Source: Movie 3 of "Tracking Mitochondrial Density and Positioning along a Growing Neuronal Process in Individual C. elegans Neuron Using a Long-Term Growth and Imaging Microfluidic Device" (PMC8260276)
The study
The authors image mitochondria in the touch receptor neurons of living C. elegans, held either in a microfluidic device or with the anesthetic levamisole, to study how mitochondria move and are positioned along the neuronal process.

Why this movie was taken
It belongs to the photobleaching experiments on L4 animals. Strain jsIs609 expresses GFP in the mitochondrial matrix of the six touch receptor neurons; some GFP also faintly fills the process. The bright spots are mitochondria on a stretch of one PLM (posterior touch neuron) process. The arrow marks a stationary mitochondrion chosen for bleaching with a 405 nm laser. Single panel, grayscale, spinning disk, 60x objective. Such movies were taken at 3 or 4 frames per second, with at least 100 frames before the bleach. The immobilization method (probably levamisole), exact frame rate, bleach time, scale and the direction of the cell body are not given for this file.

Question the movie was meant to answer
What happens to fluorescence at the arrowed site after bleaching, and how do any moving mitochondria behave there?

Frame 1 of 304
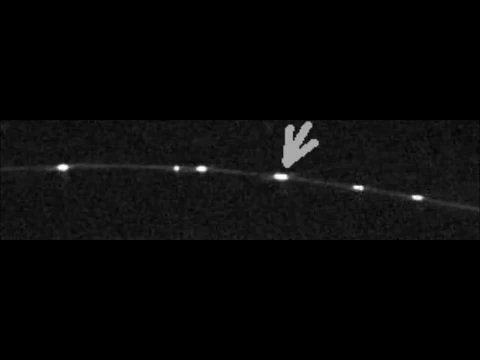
The PLM neuron keeps discrete mitochondria spaced along its long, thin process, supplying ATP and buffering calcium far from the cell body. In touch neurons generally, kinesin-1 carries mitochondria outward on microtubules and dynein returns them, but most sit docked at any one time, probably held by links to the cytoskeleton. Matrix-targeted GFP marks six separate mitochondria here, and the faint GFP in the cytoplasm traces the process as continuous between them.

The arrowed mitochondrion is the bleach target and still carries its full matrix GFP: it is bright and slightly elongated along the process, with three mitochondria on one side and two on the other. One of the three is a much smaller spot beside a larger neighbour, perhaps a small mitochondrion in transit or a fission product, though a single frame cannot show whether it moves.

Bleaching will destroy GFP fluorescence in the target without necessarily removing the organelle. Because matrix GFP is enclosed by the inner membrane and the target has visible gaps on both sides, rapid refilling by diffusion from its neighbours is unlikely. Returning signal would more plausibly come from a mitochondrion that stops there, passes through or fuses with it, while an unlabelled docked mitochondrion might also obstruct or capture traffic.

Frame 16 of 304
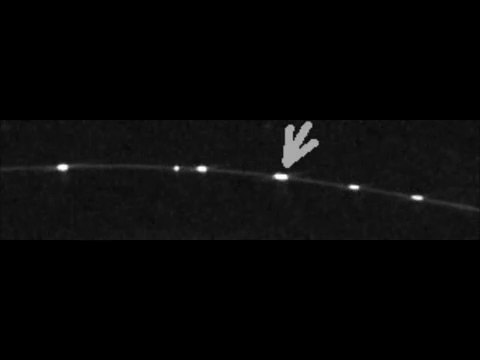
One mitochondrion has begun to move along the process: the target's nearest neighbour on the two-mitochondrion side first slips about a tenth of its length away from the target, then turns and creeps toward it by about half its own length. The other five hold their positions, so the organelle is moving relative to the process, not being carried by a shift of the whole animal. The small backward slip followed by steady advance suggests motor pulling along microtubules, probably against remaining tethers or opposing motors, since at 3 or 4 frames per second it has taken several seconds to go this far. Without knowing where the cell body lies, I cannot tell whether kinesin-1 or dynein is winning.

The target keeps its matrix GFP and has not been bleached. The small spot stays beside its larger neighbour, so it is not in transit over this interval; small size alone does not make a mitochondrion mobile.

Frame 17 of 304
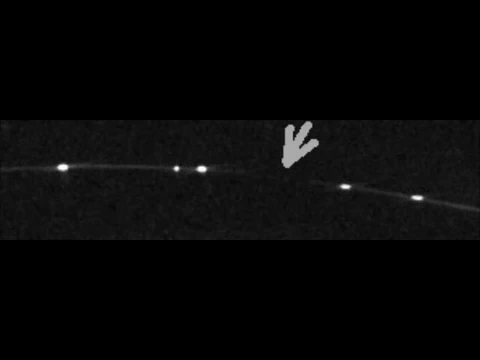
The arrowed mitochondrion has lost its matrix GFP fluorescence between these two frames, so the bleach has happened. The organelle itself has probably stayed docked, now invisible, though its function may be impaired. The faint cytoplasmic GFP has also vanished well beyond the target on both sides, while the other five mitochondria stay bright. This fits bleached cytosolic GFP spreading along the process while matrix GFP stays confined within each mitochondrion. A 405 nm injury that severed the process could also leave such a gap; cytoplasmic signal refilling it would argue for an intact process.

The moving neighbour has advanced about one more body length toward the target. The other labelled mitochondria have not moved, so transport continues, but the jump probably includes unrecorded time during the bleach and need not mean acceleration. With at least 100 pre-bleach frames originally recorded, this file may be trimmed or thinned, making my earlier "several seconds" unsafe.

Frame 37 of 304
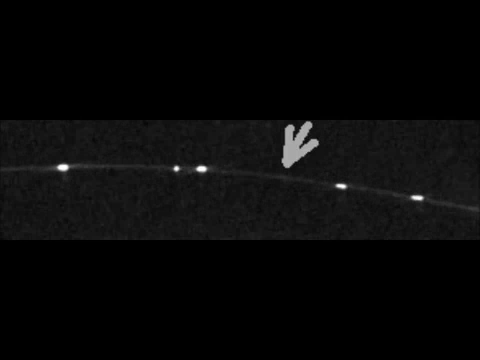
The process is refilling with cytoplasmic GFP across the bleached stretch, while the arrowed mitochondrion stays nearly dark. A faint trace already spans much of the gap within the first few frames, and by now the gap is continuous and back to roughly two-thirds of its original level, as expected if free GFP diffuses in from the unbleached process on either side. This argues against the severing I raised earlier: the cytoplasm is still connected. The target's site is slightly brighter than the process beside it, but it was no brighter than its surroundings just after the bleach and rises with them. This fits a slightly thicker pocket of cytoplasm around the dark organelle, though a trace of recovered matrix GFP is possible. Its matrix therefore seems largely sealed off by the inner membrane, with no labelled mitochondrion yet having stopped there.

The moving neighbour slows as it approaches. It creeps about two-fifths of its length closer, then shows no clear net advance over the last several frames, still well short of the bleached site. It therefore has not met the target, and the pause probably reflects local tethering, opposing motors or motor detachment. The other labelled mitochondria remain docked.

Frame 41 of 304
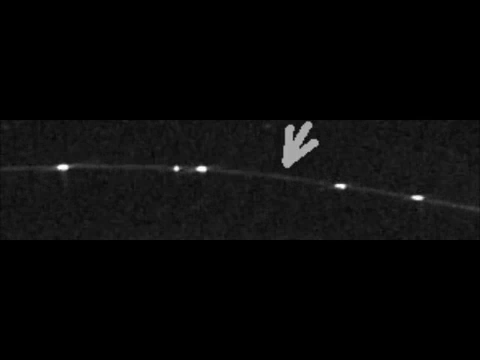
The process is in a quiet phase: the neighbour that had been approaching the target remains nearly paused, and the other four labelled mitochondria stay docked. It drifts toward the target by only about a twentieth of its length, with small back-and-forth displacements that are still larger than those of its docked neighbours. It therefore seems more loosely held than they are, probably with motors still partly engaged, but it is not in a sustained run. The pause I described earlier continues, though four frame steps are too few to tell a brief stall from stable docking.

The bleached mitochondrion has not regained its original matrix GFP, and its site stays only slightly brighter than the process around it, where cytoplasmic GFP continues to return. The contrast again fits free diffusion in the cytoplasm and a matrix largely closed off by its inner membrane. No labelled mitochondrion has reached the site, so this interval does not yet test whether the dark organelle, if still docked there, blocks, captures or fuses with passing mitochondria.

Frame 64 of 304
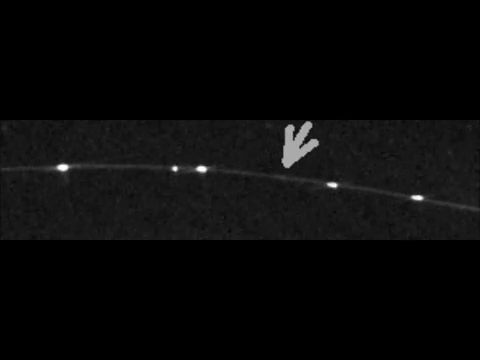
The paused mitochondrion has resumed its approach to the bleached site, so its stop was a brief stall, not stable docking. It advances about four-fifths of its own length while its neighbour farther from the target stays fixed. It first creeps and steps forward, slips back by about a sixth of its length, then covers most of the distance in the second half of the interval. The return to the same direction suggests one motor type keeps prevailing, with the backward slip probably reflecting elastic tethers or opposing motors before more motors engage. That remains a guess, since neither motors nor tethers are labelled.

The small mitochondrion also shifts along the process in the same direction, by about a third of its width, slowly widening the gap to its larger, stationary neighbour. The shift builds over some 20 frames and is well above the jitter of the docked mitochondria, so it is a real local displacement, probably slack in a tether or weak motor pull.

The bleached mitochondrion regains no bright matrix GFP. The faint local excess at its site rises along with the surrounding cytoplasm. The mover is still about five body lengths short of it, so blocking, capture and fusion remain untested.

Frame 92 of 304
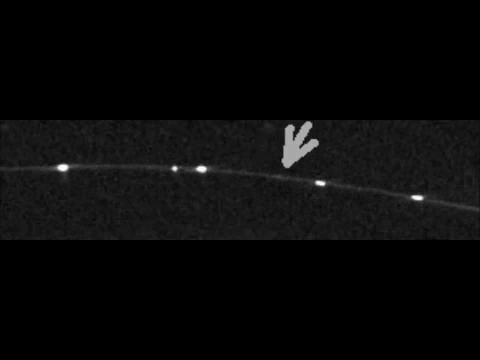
The moving mitochondrion continues toward the bleached site in short runs broken by stalls, covering about one and a quarter body lengths in total. It holds still at first, runs steadily through the middle of the interval, nearly stops, then steps forward again. Its length barely changes, so the whole organelle is being carried rather than stretching or dividing. Each run keeps the same direction, which fits one motor type that repeatedly engages and is interrupted, probably by tethers, opposing motors or obstacles on the microtubules. If the original frame rate holds and this organelle is about a micrometre long, it averages roughly 0.15 µm/s including its stalls, somewhat below the mean run speeds of about 0.23 to 0.28 µm/s in fly larval axons [PMC4705540].

The small mitochondrion makes no further advance but holds its displaced position, so its earlier shift was a lasting step and not sustained transport.

The bleached site regains no bright matrix GFP; its faint local excess levels off as the surrounding cytoplasm approaches its earlier level. The mover is still roughly four body lengths away, so its effect there remains untested.

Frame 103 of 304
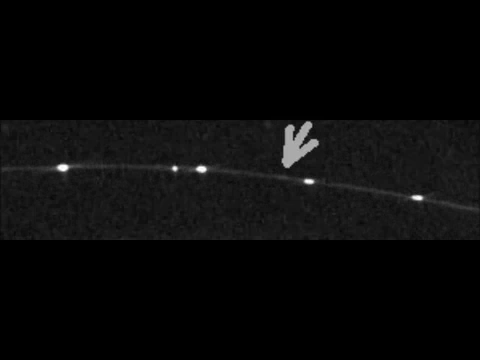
The moving mitochondrion has picked up speed toward the bleached site, covering a little over one body length in well under half the frames its previous body length took. It barely moves at first, steps forward, stalls briefly, then moves in longer and longer steps to the end of the interval. Its size and matrix signal hold steady, so the whole organelle is being carried. The longer run probably means that more motors of one type are engaged, or that a tether or opposing motor has let go. If the organelle is about a micrometre long and the original frame rate holds, it now averages roughly 0.3 to 0.4 µm/s, so the slow speed I estimated earlier reflected frequent stalling more than a low ceiling on its motors.

The other four labelled mitochondria stay docked, so the change is local to this one organelle. The bleached site regains no bright matrix GFP. The mover is now about three body lengths away, centre to centre, and shows no slowing so far.

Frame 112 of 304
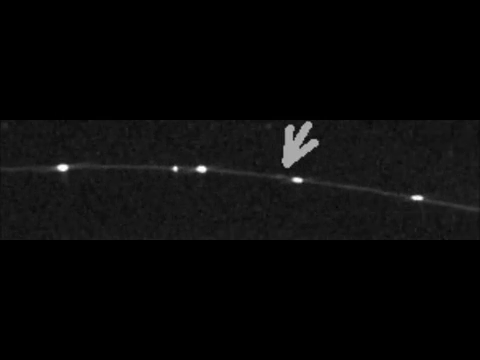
The moving mitochondrion keeps its motors engaged and closes in on the bleached site, covering a little over one body length in slightly fewer frames than its previous one. It moves quickly at first, slows somewhat in the middle, then picks up again without the stalls seen earlier. This fits sustained pulling by one dominant motor type, with a brief increase in drag rather than complete detachment or capture. With the same assumptions as before, it averages roughly 0.4 to 0.5 µm/s.

The organelle is now a little under two body lengths from the site, centre to centre, with no clear stop yet. A faint local brightening of the process lies just ahead of it, about twice as bright as the process beside it. It is not signal left over from the bleach, because the site was at background right afterwards and brightened as cytoplasmic GFP flowed back. This best fits a slight swelling filled with cytoplasmic GFP around the dark organelle, though weak recovery of matrix GFP cannot be excluded. It was there before the mover drew near, so it is not evidence of fusion.

The small mitochondrion moves part of the way back toward its larger neighbour, while the other three labelled mitochondria stay docked.

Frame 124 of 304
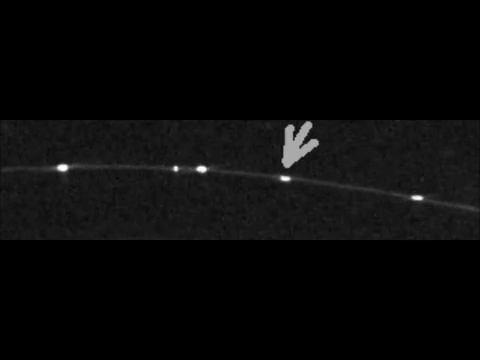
The moving mitochondrion has reached the bleached site under its own motors. It slows over the first half of the interval, almost halting about a body length short, then speeds up in longer steps to overlap the site by the end. It covers about one body length, roughly 0.3 µm/s on the earlier assumptions. The slowdown may reflect crowding or a tether near the docked organelle, but similar stalls occurred far from here, so it does not show an obstacle effect.

The signal at the arrow is the arriving organelle, not recovery of the target's own matrix GFP. It keeps its compact size and brightness, with no sign of GFP spreading into a second compartment, so fusion is not evident. Overlap at this resolution cannot distinguish passing alongside from contact. If the bleached mitochondrion is still docked there, it has not blocked the approach; whether it captures the mover depends on whether the mover now stops. The other four labelled mitochondria stay docked.

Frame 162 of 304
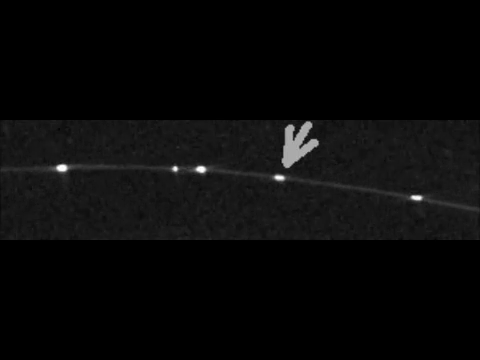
The moving mitochondrion has slowed and stalled at the bleached site instead of running straight through. It takes a few shortening steps, pauses for about eight frames just short of the target's old centre, makes one last slow run onto it, and by about halfway through the interval has covered half a body length and makes no further net progress. It then rocks back and forth by about a tenth of its length, more than the docked mitochondria do, so it is not yet held as tightly as they are. This fits motors losing their grip or being opposed, and the position makes capture by the dark, probably still-docked organelle, or by the anchoring sites that hold it, a real possibility. However, this organelle has also stalled far from the target and then resumed, so a stop of about 20 frames does not yet establish docking.

The signal here remains that of the visitor, not recovery. Its matrix GFP stays compact and about equally bright, whereas fusion with a bleached partner should spread and dilute it over a longer shared matrix. The visitor also sits about a tenth of its width to one side of the line the target occupied. The pair therefore probably lie side by side, or overlap, with separate matrices.

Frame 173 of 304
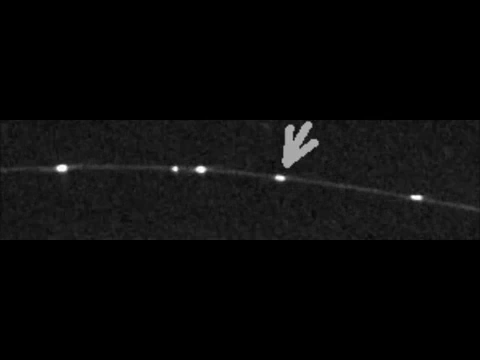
The visiting mitochondrion stays stalled at the bleached site, with no lasting net travel over these 11 frames; it rocks back and forth by up to about a tenth of its length, several times more than the docked mitochondria. The rocking suggests a loose hold, or motors still pulling against it. The halt has now lasted about 30 frames, or roughly 8 to 10 seconds if the original frame rate holds. That is probably as long as or longer than its earlier pauses, so capture at the site becomes somewhat more plausible. Lasting tethering and a prolonged motor stall would still look the same, and I cannot tell whether the dark organelle itself or a shared anchoring site would be holding it.

The visitor's matrix GFP remains compact and about as bright as before, with no extension into a neighbouring compartment. Full fusion would be expected to let matrix GFP mix within seconds, so continued contact without spreading favours two separate matrices, provided the bleached mitochondrion is still there. The other four labelled mitochondria remain docked.

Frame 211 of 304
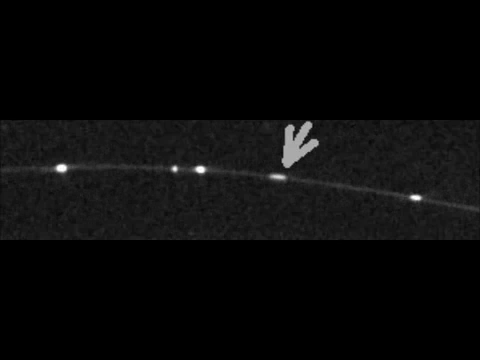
The visiting mitochondrion is no longer a compact, unchanged organelle: within a few frames it shifts sideways across the process, by about a seventh of its width, toward the side the target had occupied, and then its matrix GFP extends about half a body length farther in its direction of travel while its trailing end stays nearly put. The extension takes about 15 frames, then slows, and the body becomes slightly narrower and dimmer as it lengthens. The docked mitochondria neither lengthen nor shift sideways, so this is a change in the visitor. The further dimming in the last few frames is different: the docked mitochondria blur at the same time, so it is mostly a small focus change.

Two readings fit. The lengthened signal now covers nearly the same stretch as the target did before bleaching, as it should if the visitor has fused with the dark mitochondrion and filled its matrix. I therefore no longer favour separate matrices so firmly. But stretching, with motors pulling the front while the rear stays tethered, also explains a gradual, narrowing extension. Complete mixing into a target that was both longer and wider should have diluted the GFP strongly and widened the body, which is not seen. In fly axons, bleached mitochondria that fuse with a passing one recover abruptly [PMC4705540]; this change is slower. The bleached partner is invisible, so the two cannot yet be separated.

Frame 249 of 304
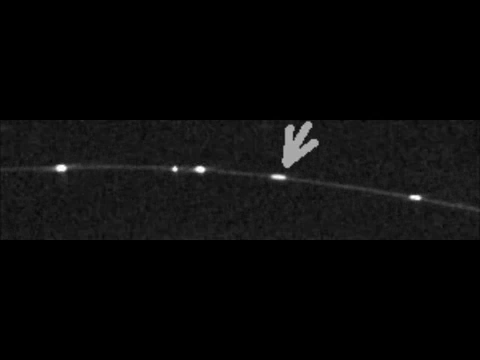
The visiting mitochondrion has settled at the bleached site. It holds its position and its lengthened shape over these 38 frames, neither recoiling nor travelling on. Since its forward progress stopped, it has stayed for roughly 100 frames (about 25 to 35 seconds if the original frame rate holds), several times longer than its earlier stalls. Docking is now better supported than a brief motor stall, whether the hold comes from the dark organelle or from a shared anchoring site.

The lack of recoil counts against a mitochondrion held stretched under brief motor tension, though sustained tension or a relaxed, elongated shape remains possible. Its matrix signal recovers within a few frames, as the docked mitochondria sharpen again, confirming that the late dimming was focus and not dilution. The body stays narrow, with no widening toward the target's former breadth, so complete mixing into a matrix of the target's size looks unlikely. Fusion remains possible but rests mainly on the persistent lengthening and its match to the target's former extent. The other four labelled mitochondria stay docked.

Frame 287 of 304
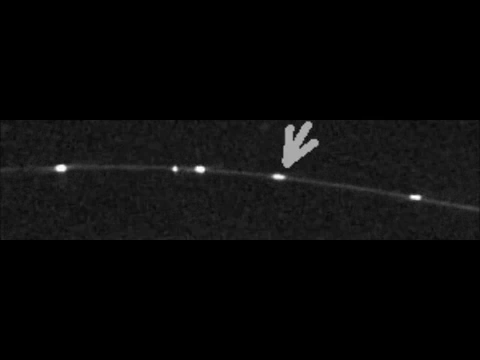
The visiting mitochondrion stays docked at the bleached site but is shortening. It keeps its length through roughly the first half of the interval, then its leading end draws back while its trailing end stays nearly fixed, leaving it about a fifth shorter, with about half of the earlier extension undone. The body widens slightly again as it shortens, so length and width change in opposite directions. The change builds over successive frames, and the other four docked labelled mitochondria show no matching change, so a shared focus shift is less likely.

This retraction qualifies my earlier point about lack of recoil. A body that narrows as it lengthens and widens as it shortens fits a stretched mitochondrion relaxing, probably as motors at its front lose their grip while its rear remains anchored, and so weakens persistent lengthening as evidence for fusion. It does not exclude fusion, because a fused organelle can also change shape, and no separate recovery of the target's matrix GFP is visible. The halt has now lasted about 140 frames, strengthening the case for capture at this site, though the tether remains unidentified.

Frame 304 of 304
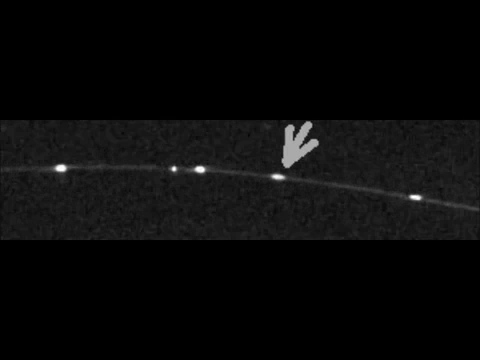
The visiting mitochondrion remains docked at the bleached site as the movie ends, about 160 frames after its forward progress stopped (roughly 40 to 55 seconds if the original frame rate holds). The shortening I described does not continue. In the last frames both ends edge together in the original direction of travel by about a tenth of its length, within the range of its earlier rocking, so this is not renewed travel.

The small mitochondrion drifts slightly toward its larger, stationary neighbour, then abruptly steps away by about a quarter of its width and holds the new position. This could be a brief motor pull or slack in its tether, but it is not sustained transport.

Overall, cytoplasmic GFP refilled the process by diffusion, whereas the target showed only a faint local brightening and no clear recovery of its own before another mitochondrion arrived. The later signal at the arrow is mainly that visitor's matrix GFP. Its long halt supports capture at an occupied docking site, but neither the dark organelle nor any tether is visible, and fusion remains unproven.

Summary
The PLM neuron keeps most of its mitochondria docked along the process while motors, probably kinesin-1 or dynein, carry a few between sites. Six carry bright matrix GFP at first, and one neighbour is already creeping toward the target by frame 16. Bleaching falls between frames 16 and 17: the target's matrix GFP and the nearby cytoplasmic GFP both vanish. Cytoplasmic GFP spans the gap again by frame 37, at roughly two-thirds of its earlier level, and is nearly back by about frame 85. The process is therefore still connected, but the target stays almost dark.

The neighbour advances toward the site with no sustained reversal, stalling around frames 29–44, slipping back slightly near frame 50, and moving fastest around frames 99–112. It reaches the bleached site by about frame 124, pauses, and makes no further net progress from about frame 143 to frame 304, roughly 40–55 s at 3–4 frames per second. It shifts sideways and lengthens by half from about frame 177 to 192, then loses about half of that extension between frames 265 and 285. Three labelled mitochondria stay docked, while the small one shifts by fractions of its width, so the neuron moves these organelles individually. Elapsed times are uncertain if the file was trimmed or thinned.

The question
The movie answers this partly. The target's own matrix GFP shows no clear recovery before the neighbour arrives (frames 17–112). A faint local brightening at its site rises with the returning cytoplasmic GFP and is probably a slightly swollen stretch of cytoplasm; it was absent just after the bleach, so it is not residual signal, though weak matrix recovery is possible. Bright signal returns only when a labelled mitochondrion moves in (frames 112–124), so the later signal at the arrow is mainly that visitor's. Frames 124–304 show it slowing and stopping there, which supports capture at an occupied site. The bleached organelle is invisible, so it could have moved unseen, and the movie cannot show whether the two touch, overlap or fuse. One event without an unbleached comparison cannot show that a docked mitochondrion causes stopping.

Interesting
1. The mover repeatedly stalls and resumes without a sustained reversal (frames 16–124), and even when halted it rocks more than the docked mitochondria. One motor type may dominate while tethers, opposing motors or obstacles interrupt it. I am confident of the pattern, but not the cause. Tracking in kinesin-1 and dynein mutants, with the cell body direction recorded, would test it.

2. The visitor stops almost exactly where the target's centre had been (compare frames 1 and 173). Both may use the same anchoring site, or the dark organelle may hold the visitor. I am confident of the position, but not the mechanism. A second outer-membrane label spared by bleaching would show whether the target remains; mapping stops against microtubule ends, actin and anchoring proteins would test a shared site.

3. The visitor lengthens after halting (frames 177–192), nearly matching the target's former extent, then partly shortens (frames 265–285). Matching that extent, and moving sideways toward the target's line, would suit fusion. But it narrows as it lengthens, widens as it shortens, and is never diluted as mixing into the larger target should require. Stretching between motors and a tether therefore seems somewhat more likely, with low confidence. In fly axons, bleached mitochondria that fuse with a passing one recover abruptly [PMC4705540]; this change was gradual. Photoactivated matrix GFP, tested in *fzo-1* and *eat-3* mutants, would distinguish matrix mixing from shape change.

